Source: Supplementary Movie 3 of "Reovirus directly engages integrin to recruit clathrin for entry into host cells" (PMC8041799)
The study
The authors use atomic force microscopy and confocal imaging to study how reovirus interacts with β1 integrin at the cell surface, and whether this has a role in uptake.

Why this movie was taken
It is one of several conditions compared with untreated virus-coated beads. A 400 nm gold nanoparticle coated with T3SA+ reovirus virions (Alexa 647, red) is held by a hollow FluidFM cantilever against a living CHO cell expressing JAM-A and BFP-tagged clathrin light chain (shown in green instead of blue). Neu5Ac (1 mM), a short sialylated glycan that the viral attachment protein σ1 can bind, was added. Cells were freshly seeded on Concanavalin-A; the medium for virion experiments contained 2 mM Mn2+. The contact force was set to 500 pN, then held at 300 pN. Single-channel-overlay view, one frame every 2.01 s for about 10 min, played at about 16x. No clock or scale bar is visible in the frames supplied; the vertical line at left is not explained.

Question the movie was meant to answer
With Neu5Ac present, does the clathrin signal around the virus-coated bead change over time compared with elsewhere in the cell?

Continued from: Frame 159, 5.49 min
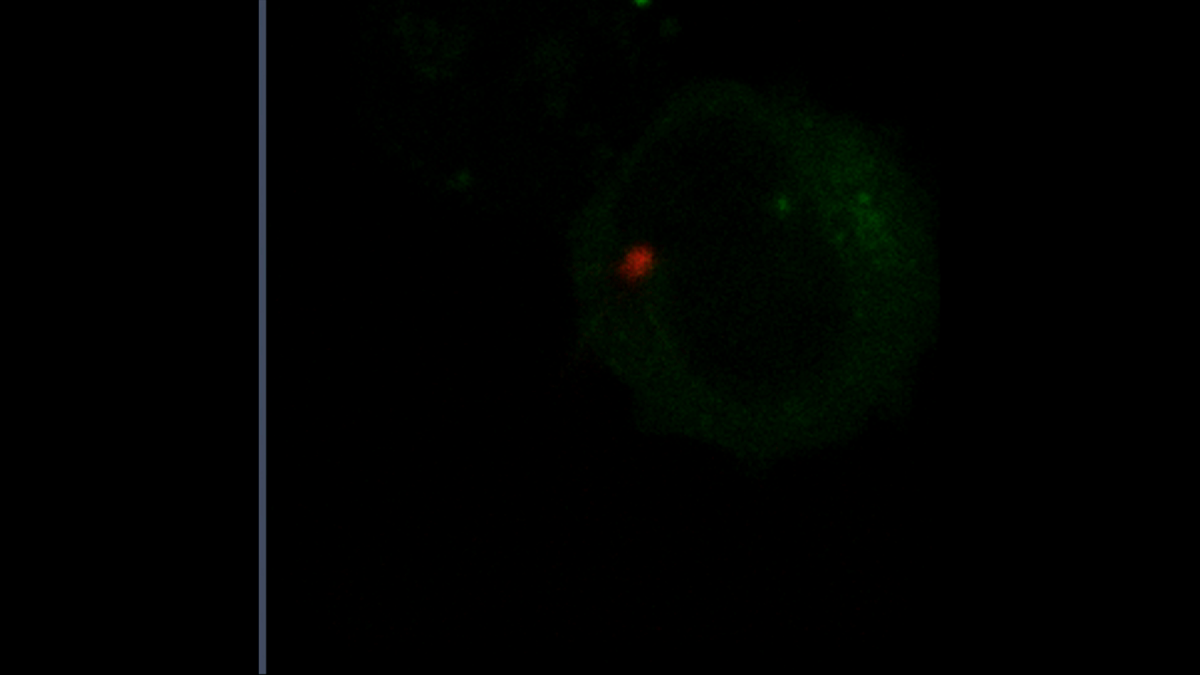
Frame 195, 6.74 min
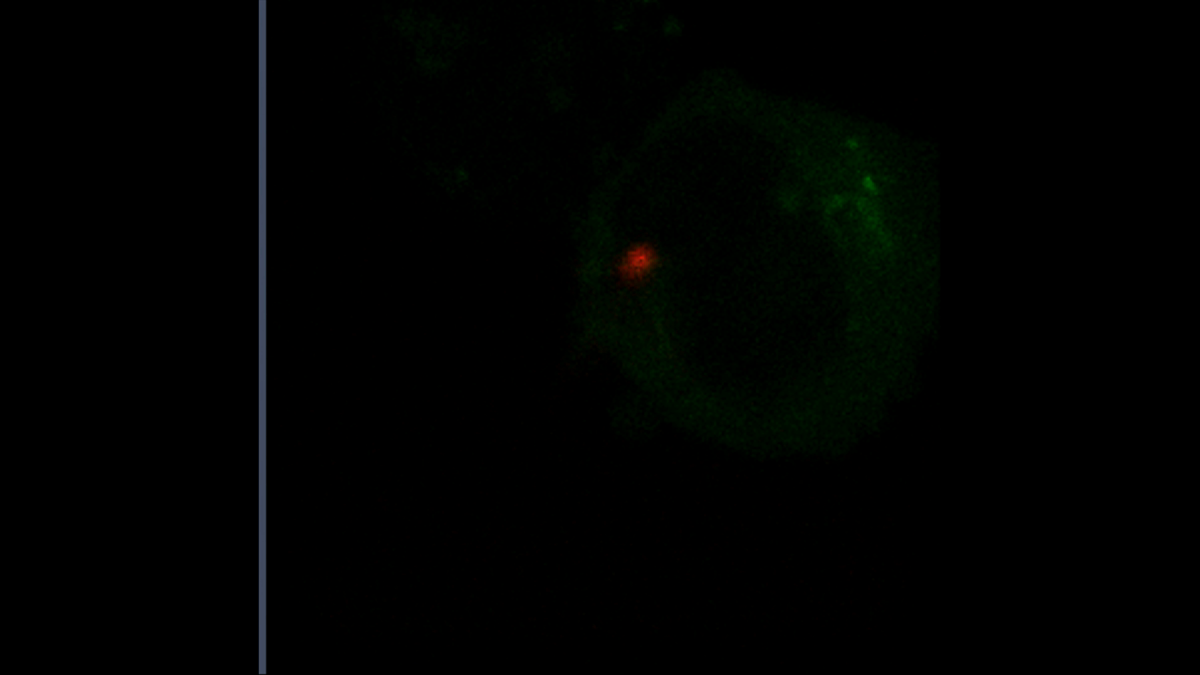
The clathrin-bearing membranes opposite the virions sharpen around a persistent dark centre, while the contact gains no visible clathrin. By 5.90 min a chain of puncta lines the outer side, and from 6.11 min clathrin encloses the dark centre clearly; the loop is still closed, though less even, at 6.74 min. Holding one place for more than two minutes makes a swollen endosome carrying coated buds, or a bent Golgi ribbon, likelier than separate vesicles that happen to surround a gap. Another punctum, nearer the upper rim, appears at 5.69 min and lasts over a minute, unlike the earlier brief visitors, so it is probably tethered. The isolated compartment fades and spreads from 5.90 min as the network sharpens, which bleaching alone cannot explain; a depth change or coat loss could.

The cortex on that side pushes outward until it meets the field limit, so its straight outer edge says nothing about shape; the angular upper margin is less like a rounded bleb and may be spreading on Concanavalin-A. Lower bulges largely smooth out, yet a faint bleb appears below the virions by 6.74 min. The virions stay fixed, with no clathrin patch beside them.

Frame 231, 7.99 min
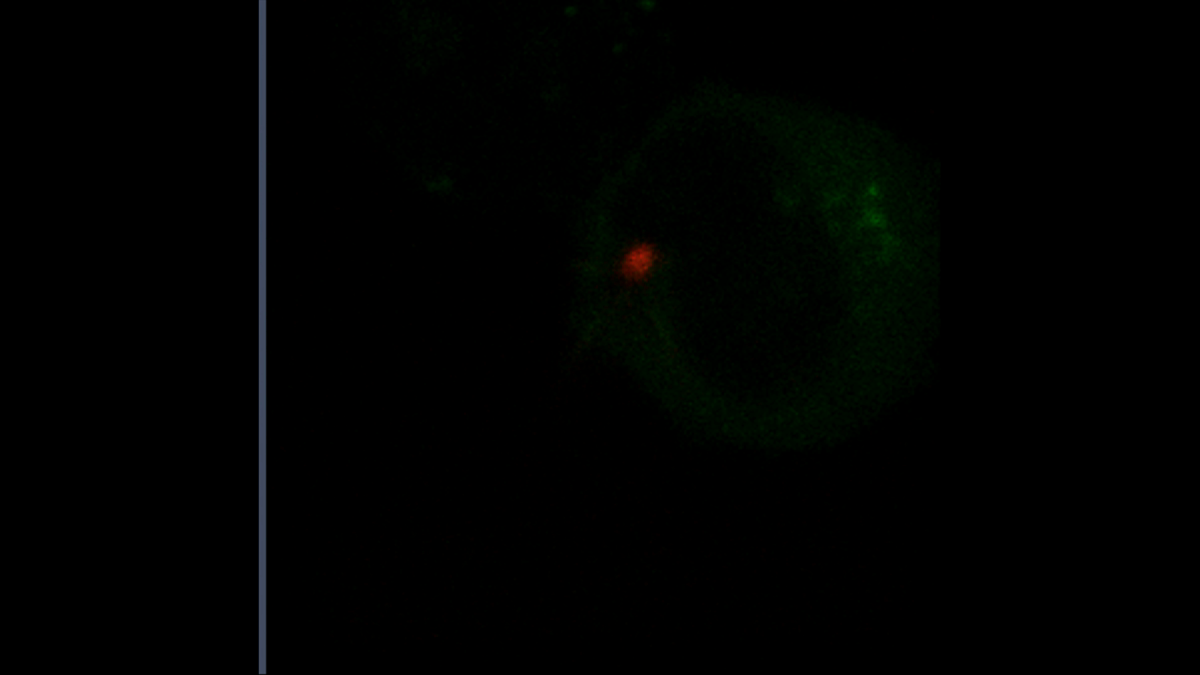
The clathrin-rich membranes opposite the virions go on rearranging over eight minutes of contact, with no visible recruitment to the bead. Clathrin keeps enclosing the dark centre at the same place until about 7.4 min; the loop then weakens and is hard to make out by 7.99 min. Its long life favours a persistent swollen endosome or a bent Golgi ribbon over a chance cluster of vesicles, with the late blurring due to depth or to real remodelling. The brightest spot separates slightly from the band from about 7.1 to 7.6 min, then returns by 7.99 min, like a carrier or bud still tethered to its parent membrane. The upper-rim punctum fades by about 7.15 min, and one lower along the inner rim brightens briefly at 7.15 min, probably crossing focus.

The bleb below the virions retracts, and a small lower point appears and withdraws. The thin straight lines that converge on the virions appear in the clathrin and virion channels alike and do not bleach with the cell, so they are probably reflections from the cantilever tip and should not be counted as clathrin.

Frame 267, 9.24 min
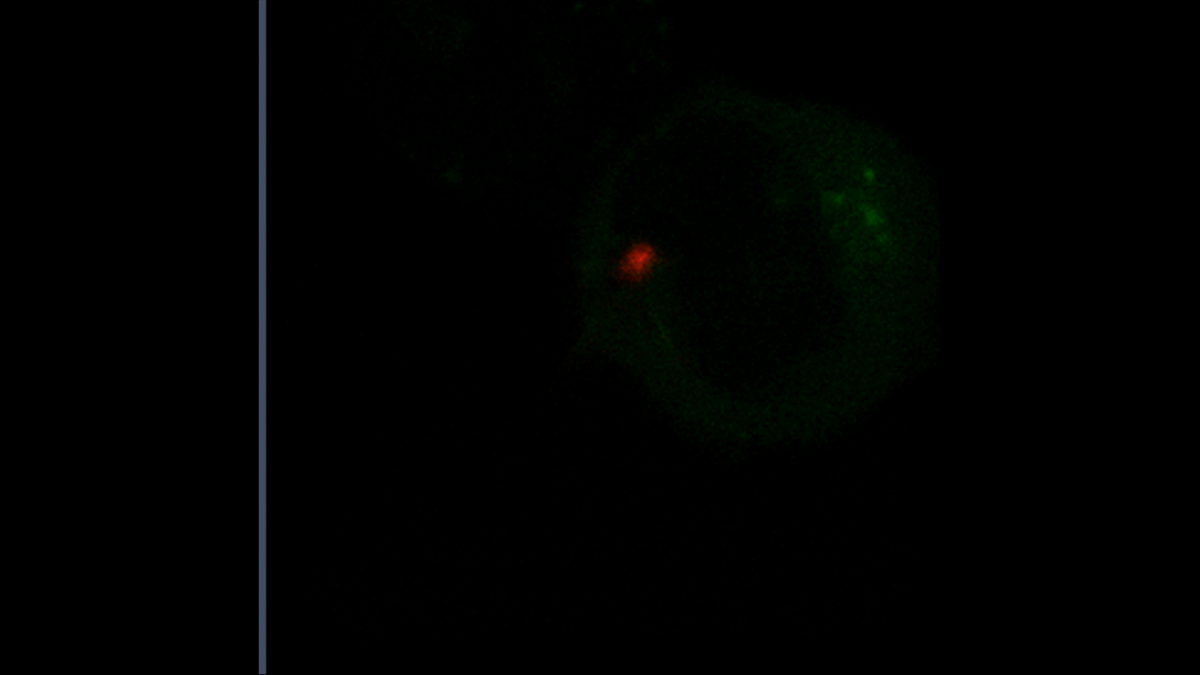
The clathrin-bearing membranes opposite the virions gather into a few bright clusters, while the contact still gains none. At 8.19 min they form a loose network around small gaps, with the brightest punctum a little farther from the band. From 8.61 min clathrin collects at the network's inner side, and by 9.24 min three foci stand out. This could be coat concentrating on Golgi or recycling-endosome subdomains, or carriers clustering there. The outermost punctum dims at 9.03 min and is bright again in place at 9.24 min, which suits a tethered structure shifting in depth better than coat loss and reassembly. The isolated compartment keeps its position but stays faint.

The cortex is quieter, with only small changes in outline and no large new bleb, so actomyosin pressure is probably better contained.

After more than nine minutes with Neu5Ac, the virions still show no visible clathrin patch. Any stronger σ1–JAM-A binding has therefore not produced obvious recruitment in this cell, although faint signal and a contact outside the focal plane could hide a weak response.

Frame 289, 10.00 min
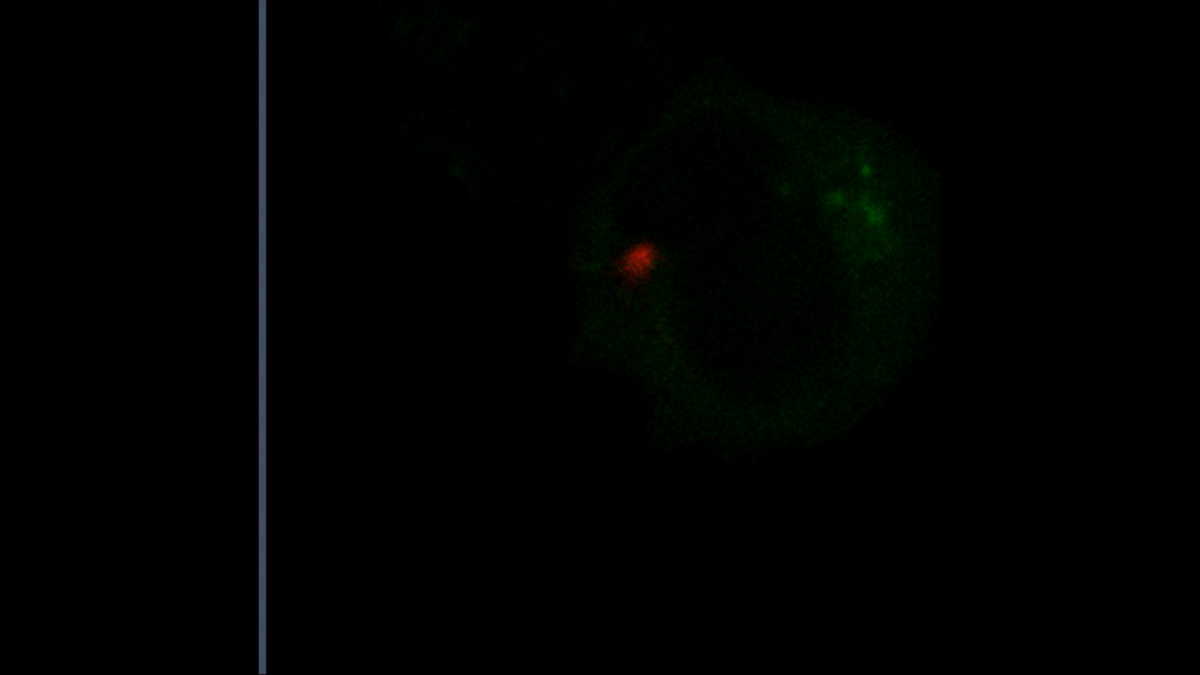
The clathrin-bearing membranes opposite the virions keep their two inner foci while the outer punctum, if it is the same structure throughout, moves in and back out. It dims and lies closer to the band at 9.38 min, is bright there by 9.62 min, and a faint strand joins that area to the largest focus around 9.76 to 9.86 min. By 10.00 min it is bright and separate again. This supports a bud or carrier tethered to its parent endosome or Golgi membrane, pulled by motors, with depth shifts adding to the flicker. The isolated compartment, long faint, is a small compact spot again, so it had probably left focus rather than lost its coat.

The cortex pushes out a low bulge below the virions from about 9.7 min.

The virions end as they began, without a clathrin patch. The streak between them and the cell edge is also present in the virion channel, so it is probably a tip reflection. Across the ten minutes with Neu5Ac, clathrin-channel signal at the virions fell in step with the bleaching cytoplasm above a constant background. In the paper's untreated movie, by contrast, the signal at the bead roughly doubled while that cell's rim dimmed about sevenfold.

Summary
In earlier work, reovirus σ1 binds glycans and then JAM-A, β1 integrin promotes uptake, and clathrin coats the budding membrane. Here Neu5Ac can occupy σ1's glycan site, and a held bead presents virions without being free to enter. At 0.00 min the rounded, blebbing cell carried diffuse clathrin light chain in its rim, brighter membranes opposite the virions, and beside the virions a faint spot and a clathrin-free hollow, probably the dent made by the cantilever tip. One punctum flared beside the virions from 0.69 to about 1.0 min and faded. The lower part of the hollow filled with diffuse cytoplasm, mostly between 2.9 and 3.6 min. Blebs eased by about 1.5 min, returned with a peak near 4.9 min, and were quietest at 9.24 min, probably as actomyosin and membrane–cortex attachment changed. The membranes opposite, probably Golgi or recycling endosomes, formed a network by 2.99 min, a dark-centred loop that lasted from about 4.1 to nearly 8 min with a ribbon beside it around 4.65 min, and separate foci from 9.24 min. Carriers came and went among them, partly through focus changes. Diffuse clathrin signal fell to about a fifth, probably by bleaching, while the virions stayed labelled and nearly stationary.

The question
In this cell, no sustained clathrin punctum, ring or patch developed around the virions with Neu5Ac present. The 0.69 min punctum lasted only about 20 seconds and moved slightly away. Clathrin-channel signal at the virions fell in proportion to the rest of the cytoplasm, above a constant background that probably comes from bead reflection and virion-channel display spill, so there was no measurable relative gain. The contrast with other movies of the paper is large: at the untreated bead the signal roughly doubled, from two thirds of that cell's rim signal to about nine times it, whereas at a dye-coated bead it only declined. Thus the change seen with untreated virions is absent here. One cell per movie cannot show how often Neu5Ac has this effect, or whether it acts through blocked glycan binding or altered JAM-A and integrin engagement; a weak response out of focus could also be missed.

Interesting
First, the nuclear edge facing the virions backs away, mostly in the first three minutes, while the far edge stays put, and cytoplasm fills both the vacated strip and the lower hollow. The tip may first squeeze cytoplasm from the contact, which then flows back as the nucleus yields. I am fairly sure of the movement, unsure of its cause. A nuclear dye, z-stacks and an uncoated tip would test it, and matter because returning cytoplasm could mimic recruitment.

Second, the network opposite keeps about a third of its signal while the neighbour's puncta fall to about a twentieth. Coat exchange with a larger unbleached pool could sustain it, or the neighbour may have left focus. Confidence is low; FRAP with Golgi and Rab11 markers would help.

Third, blebbing quiets unevenly, with a second burst near 4.9 min, perhaps as Concanavalin-A adhesion stabilizes the cortex. I am fairly sure of the overall decline, but not its cause. Actin and myosin reporters, with and without bead contact, would test this.

